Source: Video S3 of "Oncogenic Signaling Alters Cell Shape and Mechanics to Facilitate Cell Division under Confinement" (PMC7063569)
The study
The authors switch on oncogenic Ras (h-Ras G12V) in MCF10A cells, a non-transformed human epithelial line, and test what Ras and its downstream MEK-ERK signalling do to cell shape and mechanics in mitosis.

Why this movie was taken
It is one of three related movies: uninduced cells, Ras-activated cells, and Ras-activated cells with MEK blocked. This one should be the third. The cells carry Ras fused to the estrogen receptor, activated by 4-OH-tamoxifen, and were treated for 8 h with 4-OH-tamoxifen plus 2 µM PD 184352, a MEK inhibitor. Left panel: phase contrast. Right panel: LifeAct-GFP fluorescence, used to label actin, shown in grey. Cells were plated at low density. The printed clock is in minutes, from 0 to 100 over 21 frames, so about 5 min apart. Scale bar 10 µm.

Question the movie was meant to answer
How do the outline and the actin of a Ras-activated cell change over time through mitosis when MEK is inhibited?

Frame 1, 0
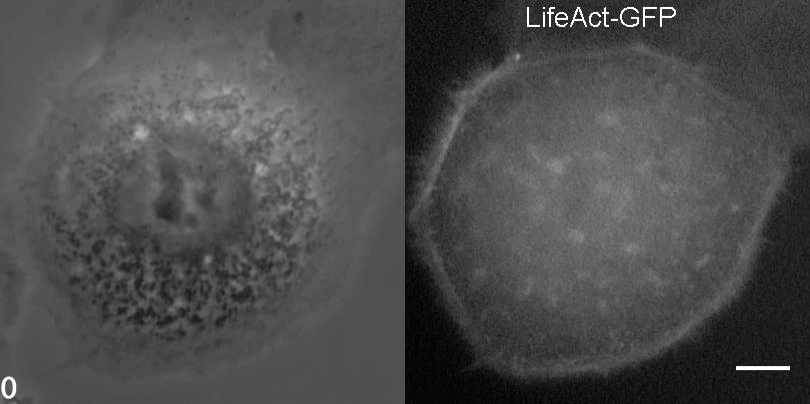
This MCF10A epithelial cell is still in interphase, spread thin on its substrate, and probably in late G2, since the movie was made to follow mitosis. Its nucleus is intact, with dark nucleoli still visible in phase, so the envelope has not broken down. Granular organelles crowd around the nucleus and leave a thin, clearer margin. The cell spans roughly 65 µm. LifeAct-GFP, which binds filamentous actin, marks bundles running along the cell edge, with fine spikes projecting outward. Such edge bundles probably hold the outline in gentle arcs between adhesions. Inside are only scattered puncta over a diffuse haze, which may include unbound probe, and there are no prominent stress fibres. The upper side appears to meet neighbouring cells.

In animal cells generally, mitotic entry loosens adhesions, and Ect2-RhoA signalling builds a contractile actomyosin cortex. Together with osmotic pressure, that cortex rounds the cell and makes room for the spindle. Oncogenic Ras could tune this machinery through MEK-ERK. Here Ras is switched on while PD 184352 blocks MEK, so the test is how far and how fast the cell rounds without that branch. The flat shape and edge-concentrated actin provide the baseline, but one interphase frame cannot reveal a drug effect.

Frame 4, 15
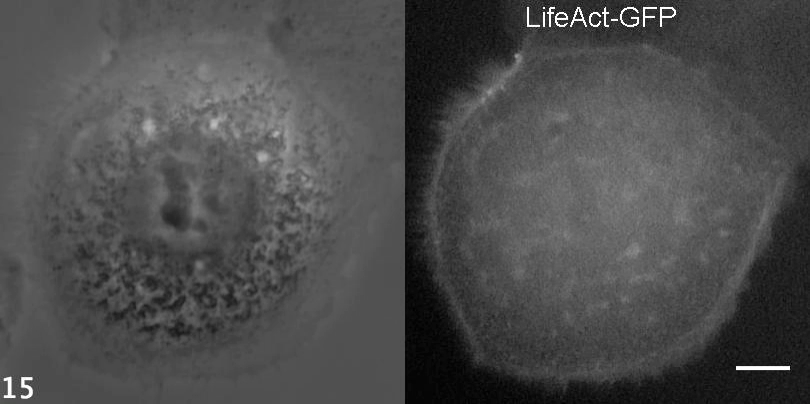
The cell is starting to let go of its substrate along one free edge, but it is still flat and its nucleus has not broken down: the dark nucleoli persist in phase. The attached corner on that side held through clock 10, then gave way by clock 15, drawing the margin in by roughly 3–4 µm. The LifeAct-marked bundle now follows a smooth arc there instead of meeting at a point. A fringe of fine actin spikes lies outside it, probably retraction fibres left where adhesions held, though filopodia are possible.

The opposite free edge and the contact with the neighbours barely move, so this is local release, not whole-cell rounding. Adhesion loosening as Cdk1 activity rises before envelope breakdown would fit, but so would an ordinary interphase edge retraction. Internal actin patches change from frame to frame, implying turnover within minutes, and no uniform mitotic cortex has formed. Any effect of MEK inhibition cannot yet be judged.

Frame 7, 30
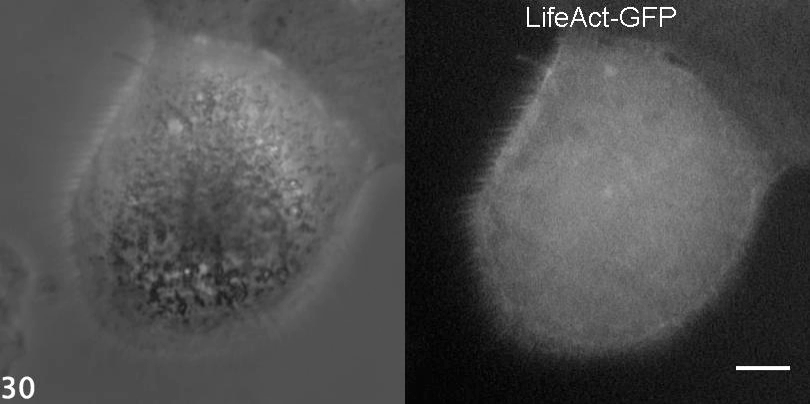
The cell has entered mitosis and begun to round: its nuclear envelope probably broke down between clock 25 and 30, when the nuclear outline and nucleoli vanished and granular organelles closed over the region. This supports mitotic entry over ordinary interphase retraction.

Rounding is abrupt. The width barely changes until clock 25, then drops from about 63 to 53 µm in five minutes as the free margins pull in. Retraction fibres now stand out perpendicular to the withdrawing edge, probably still tied to old adhesions. The neighbour side yields only partly: one end of the contact pulls in by about 7 µm, leaving a fibre at its former corner, and a small gap opens along the contact, but the rest stays joined. The outline therefore begins to taper toward the neighbours.

Internal LifeAct patches fade by clock 25 and at 30 only two compact spots stand out, while the diffuse signal brightens, probably partly because the cell is thickening. Actin may be shifting to the cortex under Ect2–RhoA, but no sharp, continuous cortical ring is visible. Rounding therefore starts with MEK inhibitor present; its extent and any drug effect cannot yet be judged.

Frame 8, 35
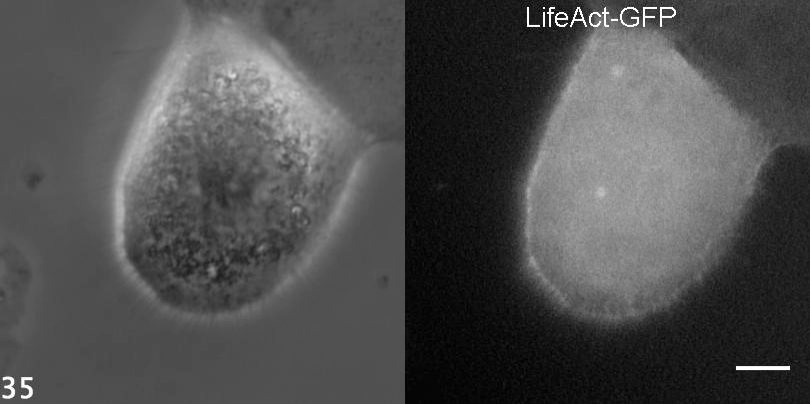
The cell is rounding fast, and its free margins now carry the first distinct actin cortex. In five minutes the far free edge retreats about 7–9 µm and the rounded end opposite the neighbours about 5 µm, narrowing the cell to roughly 44 µm. A brighter phase halo along the edge suggests that it is also thickening.

LifeAct now marks a thin, sharper line along the fastest-retracting side, where clock 30 showed only a diffuse border. It is not yet a closed ring. Actomyosin is probably assembling there under RhoA and pulling the edge in, although a steeper side wall would also sharpen the line.

The cell stays joined to its neighbours, so it is drawn into a teardrop, but the attachments are not fixed points. The lateral corner shifts about 5 µm toward the neighbours, together with the neighbour's own free margin, and the other end of the contact slips inward by a similar amount as the body tapers into a neck. Persisting cell–cell adhesion, perhaps with a neighbour that is itself moving, could explain this.

Granular organelles surround a darker central patch, probably condensed chromosomes in prometaphase. A central LifeAct spot brightens, but its identity is unclear. MEK inhibition has not prevented rapid retraction; whether it limits final rounding remains open.

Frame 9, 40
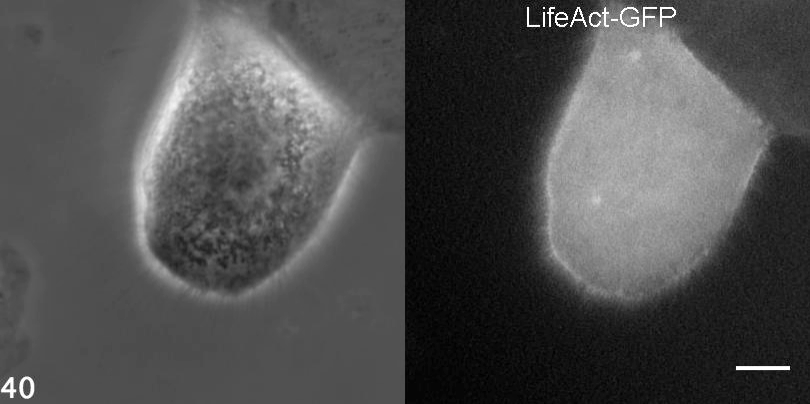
The cell keeps rounding, but its withdrawal is slowing: the far free edge and the rounded end pull in by about 2–4 µm, against roughly 8 and 5 µm in the previous interval, leaving the cell about 40 µm wide. The LifeAct-marked rim is now more continuous, running from the far edge around toward the rounded end and appearing along the other free edge below its attached corner. The dimmer marginal strip at the rounded end has largely filled in. Cortical actin is probably assembling as the thin margin is drawn into a thicker body, although steeper side walls and out-of-focus light also affect this signal.

The cell remains joined to its neighbours while shifting toward them. The lateral corner moves about 4 µm that way along with the neighbour's margin, and the neck lengthens until it crosses the edge of the field. The teardrop is therefore a body being drawn out toward its attachments, not simply one retracting against fixed anchors. Tension there probably maintains the shape and may contribute to the slowing.

The dark central patch is less distinct and no metaphase plate is resolved, so prometaphase remains tentative. The central LifeAct spot barely moves, while a second spot near the neck shifts toward the neighbours, widening their separation from about 23 to 28 µm.

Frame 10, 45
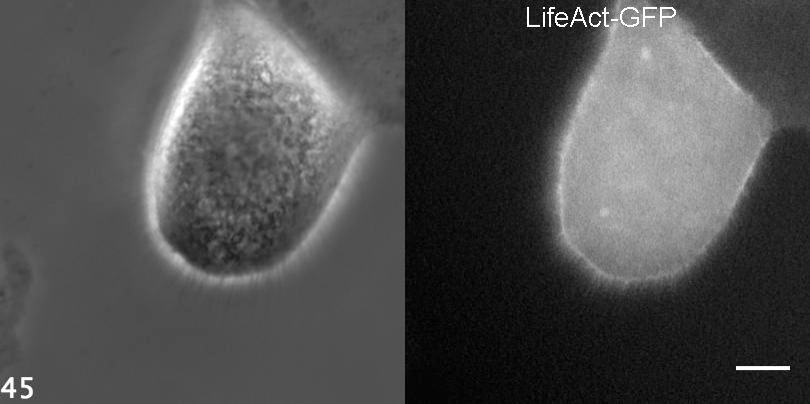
The cell is still rounding but slowing further: the far free edge pulls in about 2 µm and the rounded end about 3 µm, leaving the cell roughly 39 µm wide. The LifeAct rim is now a thin, nearly continuous line around the free margins and is clearer along the neighbour-facing flank, with short fibres still projecting from the rounded end. Actomyosin is probably consolidating into a cortex, and the brighter phase halo on the far side fits a thickening body with steeper walls.

The lateral corner at the neighbours now holds to within about 1 µm. The neck at the other attachment does not thin; at a given level it stays about 16–18 µm wide but slides some 2 µm sideways, and more of it reaches past the edge of the field. That probably means the cell is still being drawn toward its neighbours without detaching, so the teardrop persists.

The inner LifeAct spot, nearly stationary before, moves about 3 µm toward the rounded end, against that end's retreat. The spot near the neck brightens. They now lie about 30 µm apart, compared with 28 µm before. Actin at spindle poles is one guess, but the spacing is wide and no plate or spindle is resolved, so actin-coated vesicles are equally plausible.

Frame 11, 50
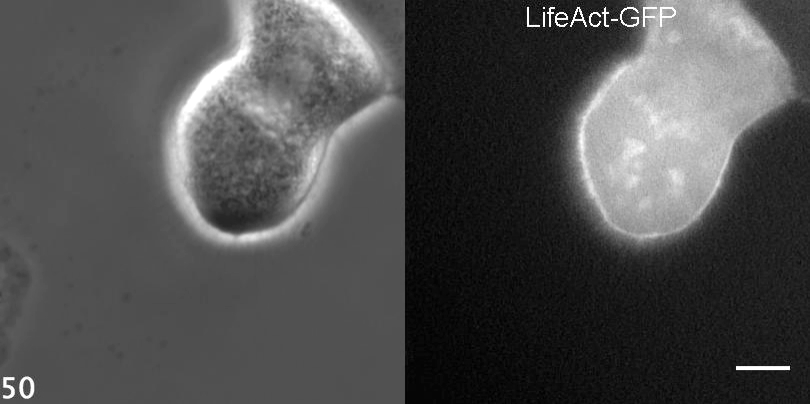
The cell has probably gone through anaphase and begun cytokinesis. The teardrop is now two lobes, pinched on opposite flanks to a waist of about 22 µm. A transverse phase-bright band and broken LifeAct patches lie close to this waist. RhoA signalling from the spindle midzone probably drives an actomyosin ring there, but no closed ring or separating chromosomes are resolved. This is 20–25 minutes after the inferred envelope breakdown, so MEK inhibition has not prevented furrowing.

The lobes behave differently. The free lobe has pulled in by about 8 µm at its end, narrowed to roughly 28 µm and lost its obvious retraction fibres, and its LifeAct rim is smoother and brighter. The other lobe stays angular, with its lateral corner shifted several micrometres outward, probably through elongation and pulling by its attachments. The cell therefore started dividing without becoming a sphere.

New LifeAct patches appear inside both lobes, brightest and most numerous in the free one and fainter along the outer flank of the attached one. They may be actin on the lower surface or on internal membranes. The earlier paired spots fit the division axis only loosely.

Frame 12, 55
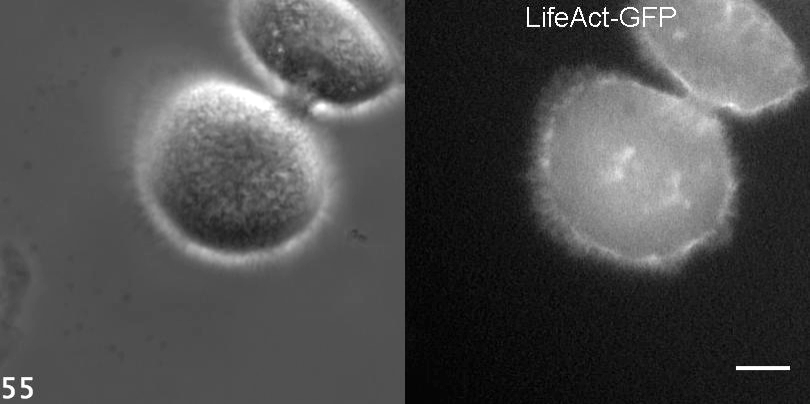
The cell has nearly finished furrowing: the waist closes from about 22 µm to a bridge roughly 5–6 µm wide in five minutes, confirming cytokinesis. An actomyosin ring probably drove this, though none is resolved. The furrow pulled in farther from the far free side, leaving the bridge off-centre. A LifeAct line marks the second daughter's furrow-facing edge, brightest beside the bridge.

The free daughter meanwhile widens from about 28 to 37 µm, and its smooth LifeAct rim breaks into patches beneath a ragged fringe. Its cortex is probably relaxing away from the furrow as ruffles or filopodia begin re-spreading; small blebs are also possible. Cytoplasm pushed from the closing waist may add to the widening. The second daughter loses its angular corner and becomes oval, so that attachment has probably loosened or been drawn in.

Two large inner LifeAct patches persist in the free daughter, and the second daughter carries fainter ones, including a compact spot. More than one patch in a single daughter makes spindle poles an unlikely explanation for the large patches, which fit basal or vesicle-associated actin better. MEK inhibition has not prevented rapid furrow closure.

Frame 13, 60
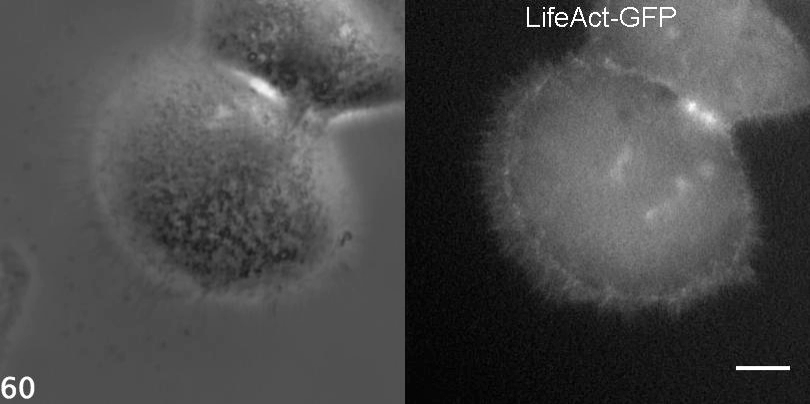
Both daughters are now re-spreading quickly. The free daughter widens from about 37 to 50 µm in five minutes, advancing mostly on its outer sides. It is thinning as it spreads: its phase halo fades, individual granular organelles become visible, and the diffuse LifeAct signal dims. The cortical line has weakened to a faint, broken arc, and a broad fringe with radial actin spikes extends beyond it. As Cdk1 activity falls after anaphase, cortical tension probably drops while Rac/Arp2/3-driven protrusions and new adhesions rebuild the interphase shape. This supports re-spreading over blebbing at clock 55.

The second daughter also flattens and broadens against its sister. LifeAct concentrates in a bright strip about 8–9 µm long at the site of the narrow bridge. It may be leftover ring actin beside the midbody or a forming cell–cell junction; abscission is not visible. Beside the strip, the cleft that the furrow cut from the far side has mostly closed, leaving a tapering phase-bright streak about 11 µm long, probably the last gap between the daughters.

The inner patches stay roughly in place but dim and change shape, which fits basal actin. MEK inhibition has not prevented rapid mitotic exit spreading.

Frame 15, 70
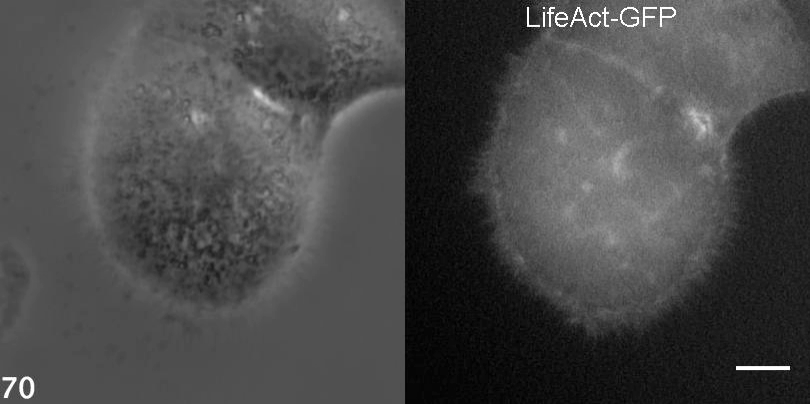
The daughters have switched from rapid all-round spreading to slower, directional spreading. The free daughter's width holds at about 50 µm, while its end opposite the sister advances about 4 µm and the flank beside the bridge pulls in by a similar amount. That flank now joins the sister through a smooth concave notch, probably as contractile edge actin bows inward between adhesions. The far margin keeps its fringe of actin spikes, consistent with continued protrusion.

The sister spreads alongside, lengthening their contact, where a thin LifeAct line forms, probably a new cell–cell junction or overlapping margins. The phase-bright cleft between them shortens from about 11 to 8 µm, as if the daughters are sealing together. The bright strip at the former bridge shortens by clock 65, then opens into a dimmer filamentous cluster by 70. This favours leftover ring actin being dismantled, though junction remodelling could contribute; abscission remains unresolved.

In the sister, a smooth grey oval with a few dark spots emerges among the organelles by 70, probably a re-forming nucleus. No clear nucleus is visible yet in the free daughter, where one elongated LifeAct patch persists while others rearrange into scattered puncta, resembling interphase basal actin. MEK inhibition has not prevented this return toward an interphase-like shape.

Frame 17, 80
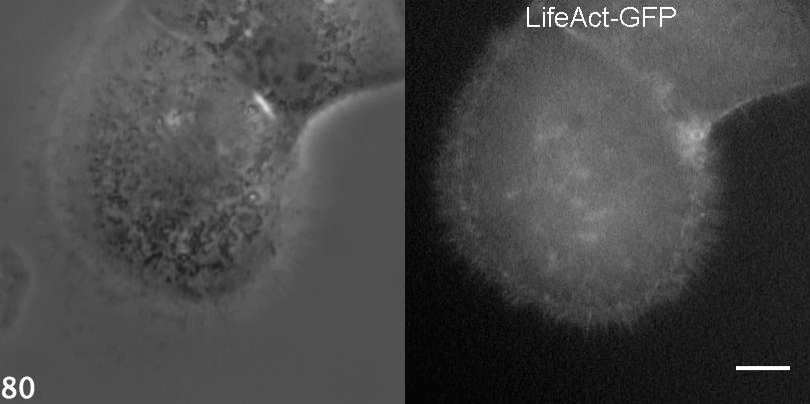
The sister has probably rebuilt its nucleus: by clock 75–80 a smooth, organelle-free oval with distinct dark nucleolus-like spots stands out, about 25–30 minutes after furrowing was first seen. A smooth, organelle-poor area in the free daughter near the contact may be its reforming nucleus, though no envelope is resolved.

The free daughter is still flattening, now toward its outer side, away from the notch beside the former bridge. That margin advances about 7 µm over ten minutes, while the notch-side flank retracts about 2 µm and the far tip draws back slightly after 75. The cell therefore widens to about 52 µm and shifts outward, with radial actin spikes around its free margin. Branched-actin protrusion probably drives the advance. A weaker phase halo and more dispersed organelles support thinning.

LifeAct gathers again into a compact cluster at the notch, joined to a thin, straighter line along the sister's free edge, probably a contractile bundle anchored there. This favours adhesion or junction remodelling over simple ring dismantling. The line along the rest of the contact fades but remains faintly visible, so a mature junction is unproven. The phase-bright streak shrinks to about 6 µm and lies some 7 µm from the LifeAct cluster, so it is more likely the closing cleft than a midbody; abscission remains unresolved.

Inner patches form an arc at 75, then break up, consistent with rapid actin turnover.

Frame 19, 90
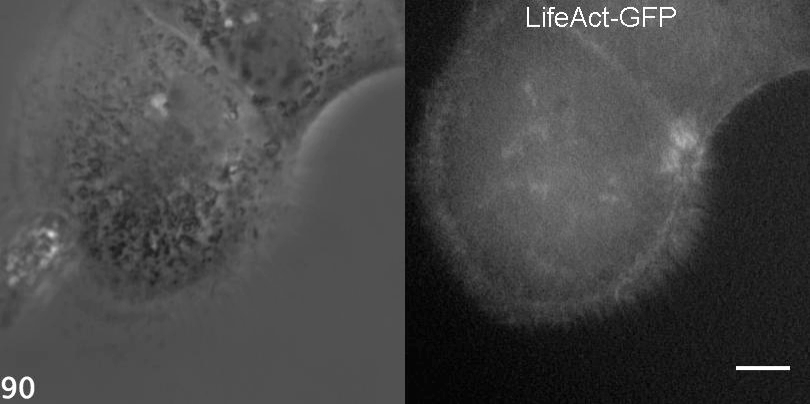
The daughters are settling into a spread, paired state, and the free daughter is reorganising its edge actin more than gaining area. Its outer side creeps out about 3 µm while the far end holds, leaving the width near 53 µm. A faint LifeAct arc at clock 85 becomes a clearer band by 90, running parallel to much of the free margin behind a fringe of radial spikes. It is probably a transverse actin arc at the base of the protrusive zone, built as myosin gathers filaments flowing inward.

The phase-bright cleft between the daughters disappears by 85, and a thin, straight LifeAct line runs along the contact by 90, matched by a phase line. Together these suggest that the last gap has closed and strengthen the case for a new cell–cell junction. Whether the bridge has been cut cannot be told. The notch cluster spreads into several foci with radiating filaments, and the sister's free edge bows inward by about 2–3 µm, suggesting tension focused there.

The smooth, organelle-poor area in the free daughter persists, with a faint darker spot, probably a reforming nucleus, beside the sister's nucleus with its dark nucleoli.

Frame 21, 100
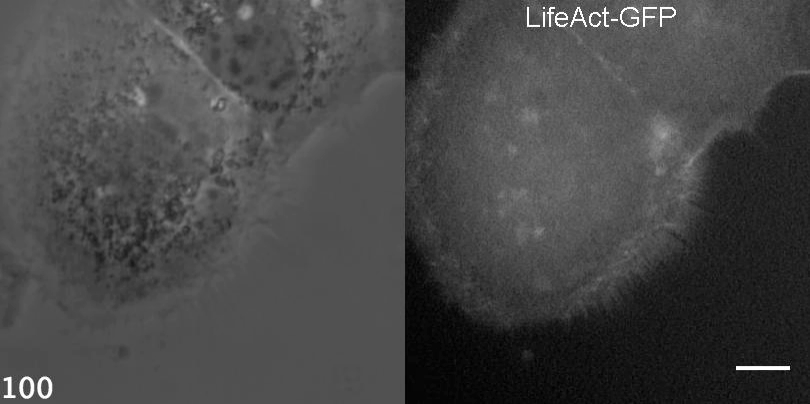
The sister has switched from pulling its free edge taut to protruding from it. Its smooth inward bow becomes scalloped by clock 95, and by 100 the margin has filled about 6 µm into the notch. The edge loses its bright phase halo, indicating a thin lamella, probably pushed out by branched actin after the tensioned bundle gave way.

The notch LifeAct cluster dims and now lies several micrometres inside the margin, so it no longer anchors the edge; this weakens the earlier tension-focus reading and revives actin remnants or junction remodelling. The free daughter still creeps outward, now past the field edge. Its flank beside the notch straightens as the transverse arc breaks up and re-forms as a straighter band behind radial spikes.

The contact line sharpens in phase, but its LifeAct becomes patchy, so junction maturity stays unproven. The sister's nucleus, visible since about clock 70–75, now has a clearer outline and sharper dark nucleoli, fitting early G1.

With MEK presumably blocked, this cell rounded only to a teardrop, divided and re-spread. Its neighbour attachments could also have kept it from rounding, so one cell cannot assign that shape to the inhibitor.

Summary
Mitotic rounding couples adhesion release to a contractile actomyosin cortex; cytokinesis then focuses contraction at the equator, and mitotic exit restores spreading. This cell starts flat, about 65 µm wide, with LifeAct in edge bundles and scattered patches. One free margin releases by clock 15, and the nucleus and nucleoli disappear between 25 and 30, probably marking envelope breakdown. Fast retraction narrows the cell to about 44 µm at 35 and 39 µm at 45, while internal patches fade and a thin LifeAct rim forms. The cell stays joined to its neighbours, but the attachments move: one end of the contact slips and the body is drawn toward them as a teardrop. Furrowing is under way at 50, with a waist of about 22 µm, and only a 5–6 µm bridge remains at 55. RhoA-driven contraction probably powers both steps, though myosin and RhoA are not labelled. The daughters re-spread rapidly by 60, then more slowly, rebuilding spike-fringed margins. The cleft between them closes by 85, leaving a shared contact line, and the sister probably has a nucleus with nucleoli by 75.

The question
The movie answers partly. The outline goes from flat (0) to teardrop (35–45), two lobes (50) and re-spread daughters (60–100). Actin moves from edge bundles and patches to a thin cortical rim, sharpest on the free lobe at 50, then returns to fringes, arcs and patches. Rounding, furrowing and re-spreading therefore all occur with Ras active and MEK presumably inhibited, but rounding is incomplete. In the companion movies, the presumed uninduced cell shrinks to an ellipse of about 39 × 26 µm and the presumed Ras-activated cell to a near-circle of about 23 × 22 µm; this cell still covers at least 52 × 38 µm at 45. That direction fits MEK signalling being needed for the stronger Ras rounding, and MEK inhibition is reported to alter mitotic rounding in these cells (PMC7614879). But this is one cell per condition, this cell began larger (about 3,200 µm² against 2,200–2,500) and neighbour attachments could also restrict it. The field cuts off the attached end, height is unmeasured, and treatments are inferred from file order.

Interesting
1. The lobes differ at 50: the free one is smooth with a sharp LifeAct rim, while the attached one is angular with a weaker rim. Adhesion may locally oppose cortical tension, and the attached corner travels with the neighbour's margin from 30 to 50, so the neighbour may be pulling. The difference is clear, its cause uncertain. Compare isolated and contacting cells, cut the attachment by laser, and image paxillin, E-cadherin and myosin.

2. Internal LifeAct patches fade before rounding, apart from two compact spots, and reappear by 50 in both lobes, more strongly in the free one. They could be basal actin or actin-coated membranes, and the imbalance may reflect focus. I am fairly sure of the timing, unsure of identity. Confocal stacks or TIRF with membrane and adhesion markers, plus Arp2/3 inhibition, would help.

3. A LifeAct focus at the former bridge persists, changing shape, from 60 to 100, while the phase-bright streak about 7 µm away shortens and vanishes by 85, probably the closing cleft. The focus may be ring remnants or a forming junction; I am moderately sure it is division-derived. Track anillin, a midbody marker and E-cadherin.

